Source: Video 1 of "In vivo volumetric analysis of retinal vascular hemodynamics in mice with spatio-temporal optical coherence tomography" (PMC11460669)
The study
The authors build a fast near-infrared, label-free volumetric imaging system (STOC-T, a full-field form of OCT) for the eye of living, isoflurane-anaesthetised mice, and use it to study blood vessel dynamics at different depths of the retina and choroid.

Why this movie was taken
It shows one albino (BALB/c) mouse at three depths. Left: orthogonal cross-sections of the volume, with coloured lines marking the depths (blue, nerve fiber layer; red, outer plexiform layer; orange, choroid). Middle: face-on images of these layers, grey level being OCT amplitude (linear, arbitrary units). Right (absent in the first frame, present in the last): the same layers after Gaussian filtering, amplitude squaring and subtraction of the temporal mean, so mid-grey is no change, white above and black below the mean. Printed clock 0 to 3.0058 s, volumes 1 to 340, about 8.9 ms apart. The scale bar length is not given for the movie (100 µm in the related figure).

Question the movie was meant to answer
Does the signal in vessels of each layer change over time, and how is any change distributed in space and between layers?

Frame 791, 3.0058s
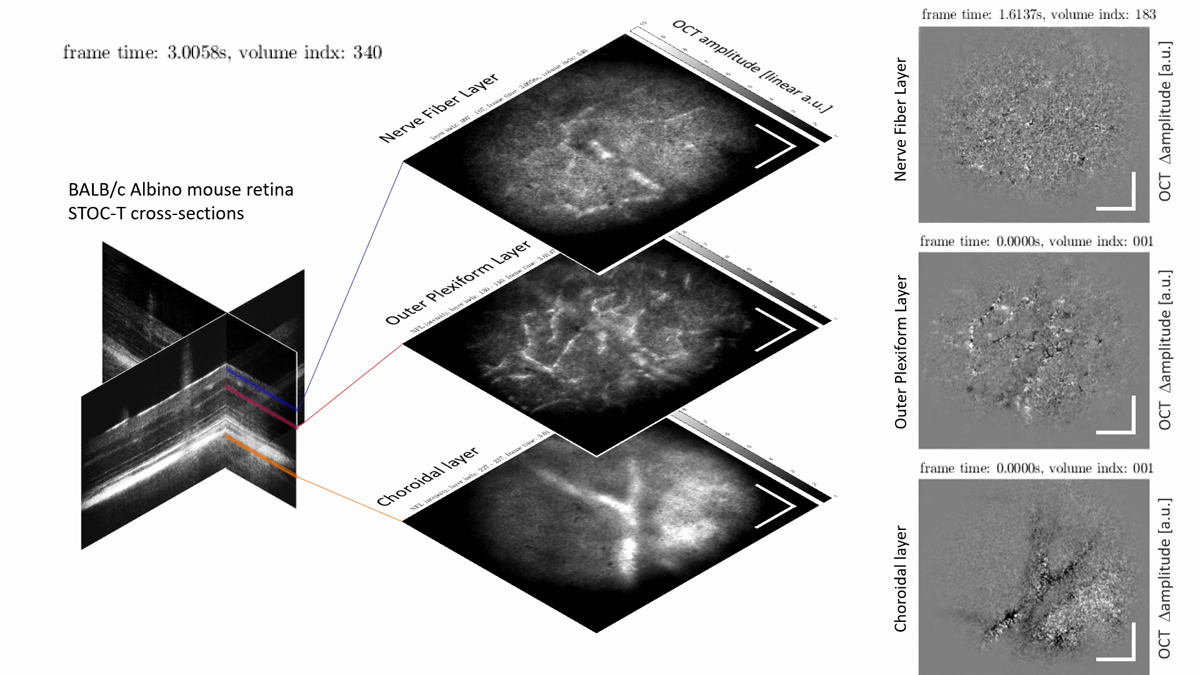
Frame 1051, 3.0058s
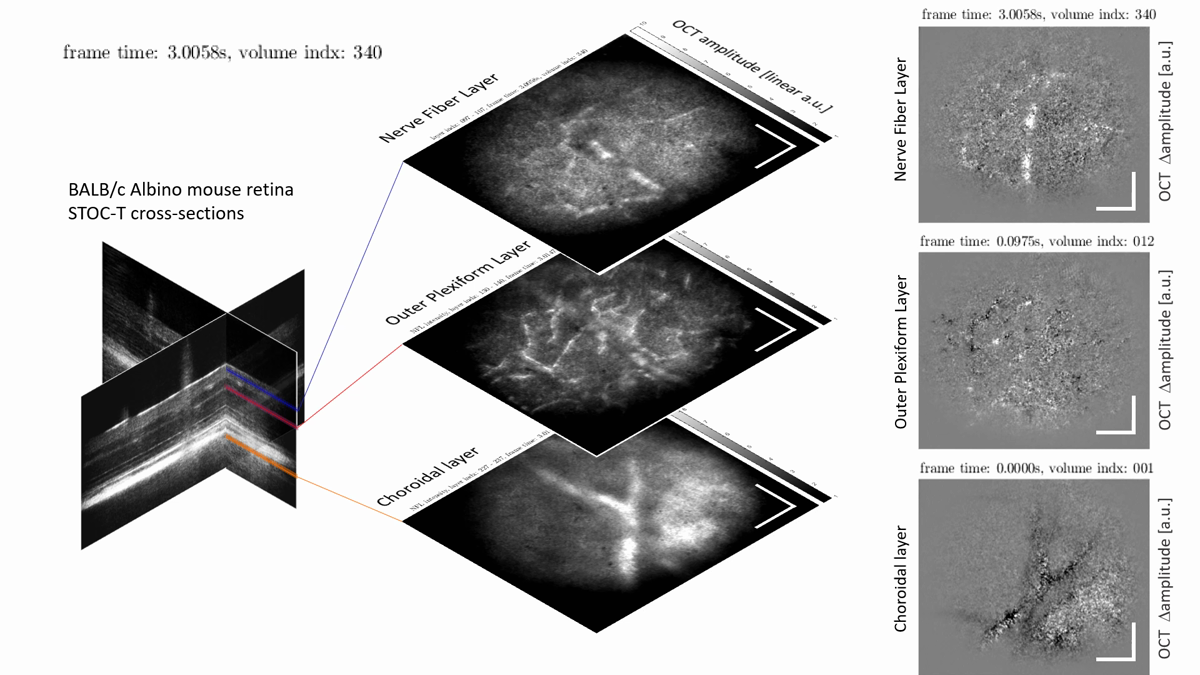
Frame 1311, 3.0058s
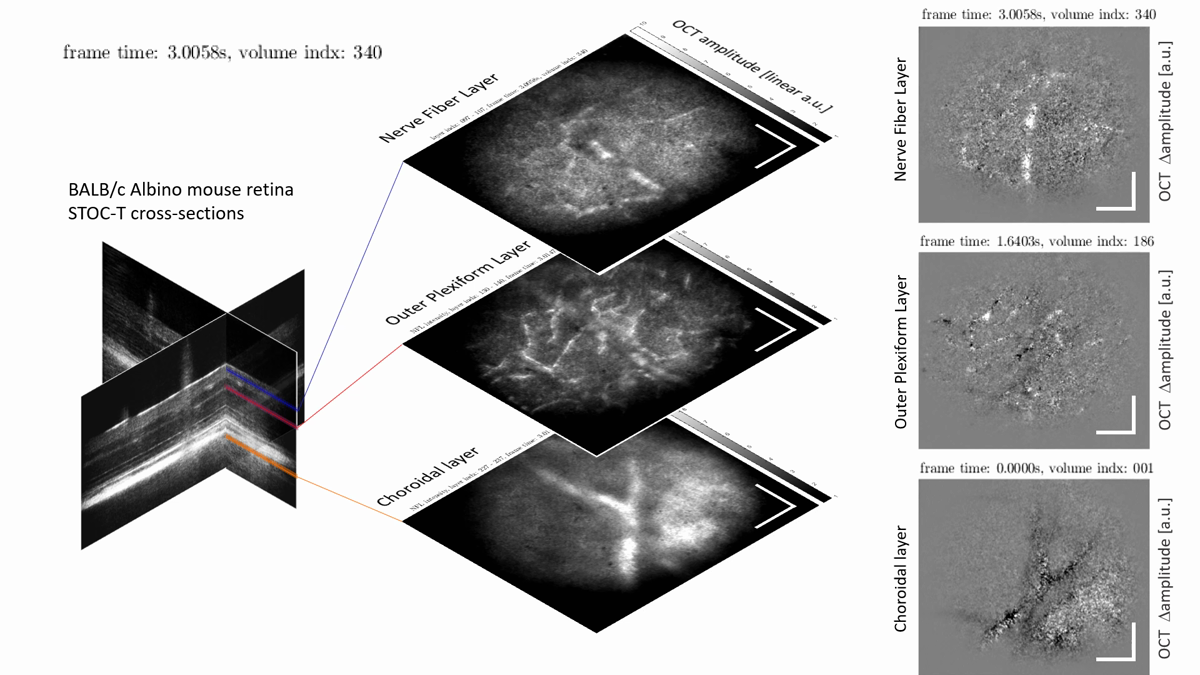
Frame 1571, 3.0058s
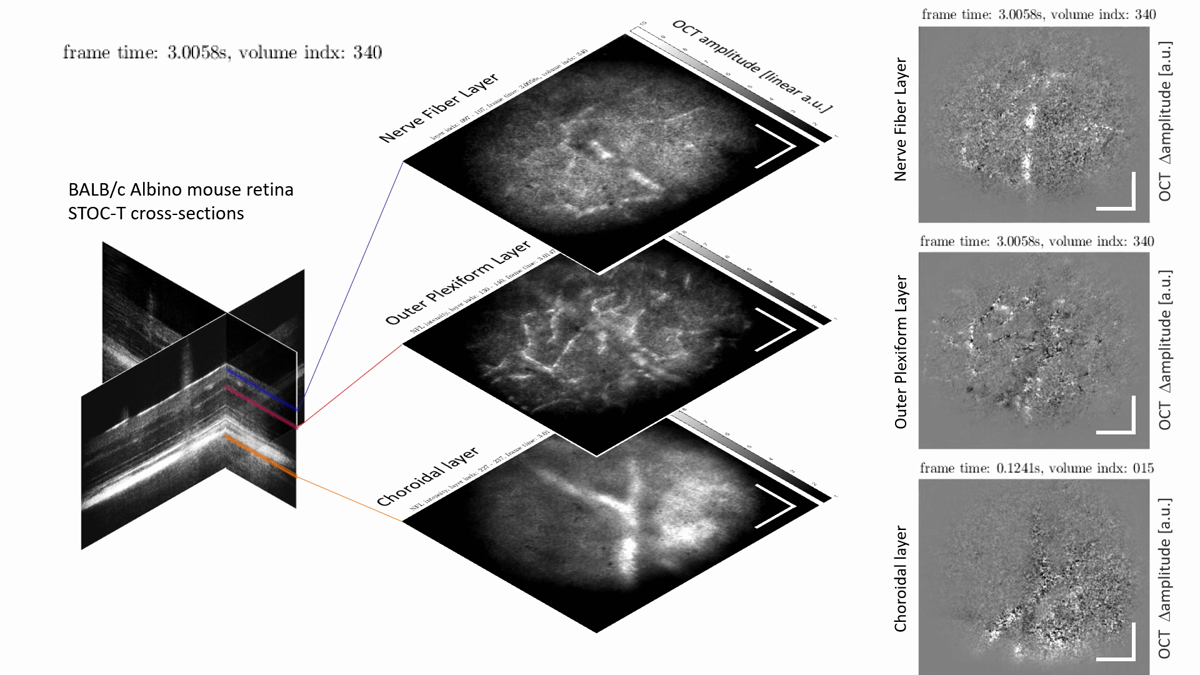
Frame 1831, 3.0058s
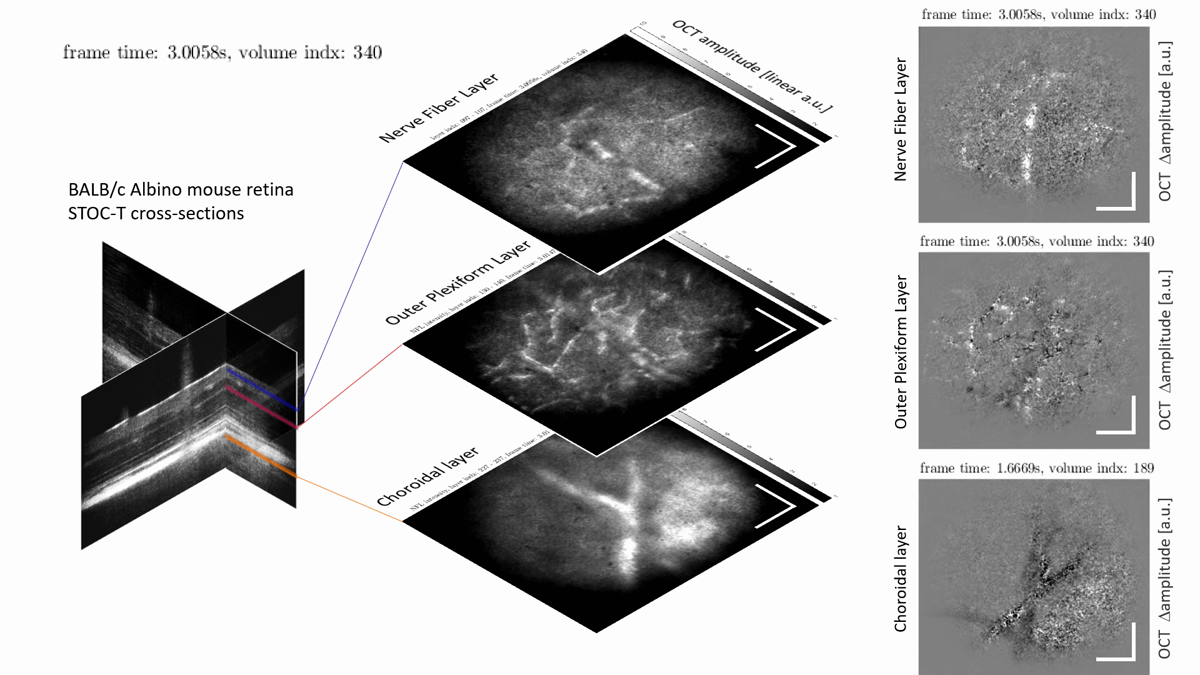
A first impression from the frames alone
Brief whole-field disturbances recur in the retina and choroid on a rhythm that is not the heartbeat. Seen: the nerve fiber layer map has unusually strong grain across the tissue and uneven grey toward its edges at 0.771, 1.800 and 2.829 s (frames 648, 825, 1001), while maps sampled between these are quieter. The choroidal map has a dark band along one outer edge at 1.268 and 2.323 s (frames 1766, 1943). Retinal episodes are about 1.03 s apart and choroidal ones about 1.06 s, with the choroidal times near the midpoints. One event roughly every 0.5 s would fit both. The retinal episodes fall at different heartbeat phases, given a beat of about 0.166 s. Inference: breathing probably jolts the eye or the optical path briefly, changing speckle everywhere. This differs from the smooth 2 Hz swing in notes 9 and 10, which was assigned to one choroidal patch: here the tissue itself is disturbed. The sheets sample only about every 0.35 s, so the true rate may be aliased. If respiratory, these times should be excluded before reading capillary fluctuations as red-cell traffic.

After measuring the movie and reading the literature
Breathing-like jolts every half second shake the image
In one recording of an anaesthetised mouse eye, the whole image of the retina and choroid is briefly knocked sideways about twice a second, at all depths almost together and not locked to the heartbeat, most likely by breathing, and image registration removes most but not all of it.

What is missing first: there is no respiration trace, no phantom movie and no second unselected animal. Breathing as the cause is therefore inferred, from one three-second recording of one mouse.

The first reader saw, in sparse stills, bursts of grain across the nerve fiber layer and dark rims in the choroid, and guessed that breathing jolts the eye. The bursts are real. At every decoded frame, all three depths show the same six events, near 0.27, 0.77, 1.26, 1.78, 2.30 and 2.83 s. The apparent alternation between retina and choroid came from looking every 0.35 s. Video 2, the same recording with two depths side by side, gives the same six in both layers, 6-18 ms apart, every 0.513 s with 3.4% jitter, or 1.95 Hz. At looser thresholds further small dips appear. The grain rises in nearly every tile, not only over vessels.

At the rim of the picture, the illuminated field jumps sideways relative to the registered retina by about 1.3-2.4 pixels per axis, in the same direction at 6 of 6 events and at both depths, beyond the off-event range. That is expected if the eye moves and registration puts the tissue back. The repair is imperfect: a 0.1-0.35 pixel shift remains and the speckle changes in a partly repeating pattern. Removing the rigid shift does not restore it, so local distortion or a small depth error must contribute; these were not separated.

Heartbeat is a poor driver. It runs at about 6.05 Hz, with 2.95-3.23 beats between events, and the events drift through its phase; clustering is not significant (p 0.32 and 0.46), though six events are few. A 2 Hz vibration of the apparatus is unlikely but not excluded. The authors' between-breath recording shows no such events, but they selected it for that, and injected shifts under about 0.35 pixel would have been missed. Its apparent gap of about 2 s between breaths is also much longer than the interval here.

The paper mentions breathing only for that other recording. The phenomenon is known: isoflurane-anaesthetised mouse retina has a 1.95 Hz OCT peak of respiratory order, and awake mouse eye motion peaks at 2 Hz.

In the one capillary tested, the travelling signal keeps the same lag without the events, but correlations are low and its spectrum includes power at 1.95 Hz, so contamination looks small rather than absent. This is a useful motion check, not new biology.

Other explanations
1. Heartbeat subharmonic, every third beat (about 5%). For: 2.95-3.23 beats per event and the first three events near one phase. Against: phase drifts by about half a cycle; phase clustering not significant (R 0.44, p 0.32; R 0.37, p 0.46). Six events cannot exclude weak coupling.
2. Instrument, table or heating-pad vibration near 2 Hz (about 4%). For: all depths together. Against: 3.4% interval jitter, slow lengthening, absent in Video 3. Not excluded: no phantom movie and Video 3 is selected and only moderately sensitive.
3. Eye-muscle twitch (about 2%). Against: regular, same direction 6/6.
4. A real 2 Hz flow or tissue process (about 1%). Against: the illumination rim moves in 6/6 events at both depths.
5. Encoding artefact or chance (under 1%). Against: same times in three separately timed panels and a second file.

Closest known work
Nearest: PMC8884196 (opened). Isoflurane mouse retina OCT with a 1.95 Hz peak and up to three harmonics in the anterior retina, described as of the order of the respiration rate, and respiratory motion said to displace the beam on the pupil and offset the scan. Same: anaesthetic, tissue, rate, mechanism. Differs: scanning OCT and axial phase, not registered full-field amplitude maps. Left as new: only the form of the residue in this one STOC-T recording.
- PMC10227058 (opened): awake mouse eye motion peaks at 2 and 9 Hz, ascribed to breathing and heartbeat.
- PMC6516827 (opened): respiratory eye motion and residual respiratory/cardiac wall motion in anaesthetised mouse blood-flow imaging.
- PMC13104790 (opened): breathing motion often gives OCT artefacts in mice.
- PMC8493718 (opened): breathing under isoflurane, faster than here in the passages seen.
- PMC5562765 (opened): no match for breathing.

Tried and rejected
- Alternation of retinal and choroidal episodes: rejected, 6/6 shared.
- Rigid residual shift as the whole cause of the grain: rejected.
- Layer-specific disturbance: rejected; NFL and choroid residues correlate at 0.42 and shifts agree.
- Does it spoil the paper's capillary reading? Tested in 1 OPL capillary, the vertical one that appears to match Fig. 4f, at 43 Hz: best lag about 23 ms over 6 px, 70 ms over 9 px, 117 ms over 12 px, the same with all volumes and with events removed. Correlations are low (0.16-0.31 all, 0.23-0.35 quiet); fluctuation at events 1.10 times quiet. Its spectrum does carry power at 1.95 and 3.9 Hz (0.50 and 0.49 of maximum, about as at 6.05 Hz, 0.52), so a contribution is not excluded. The event-only estimate failed (too few samples).
- Video 3 sensitivity by injection: moderate only.
- The first shift measurement crashed and was redone.

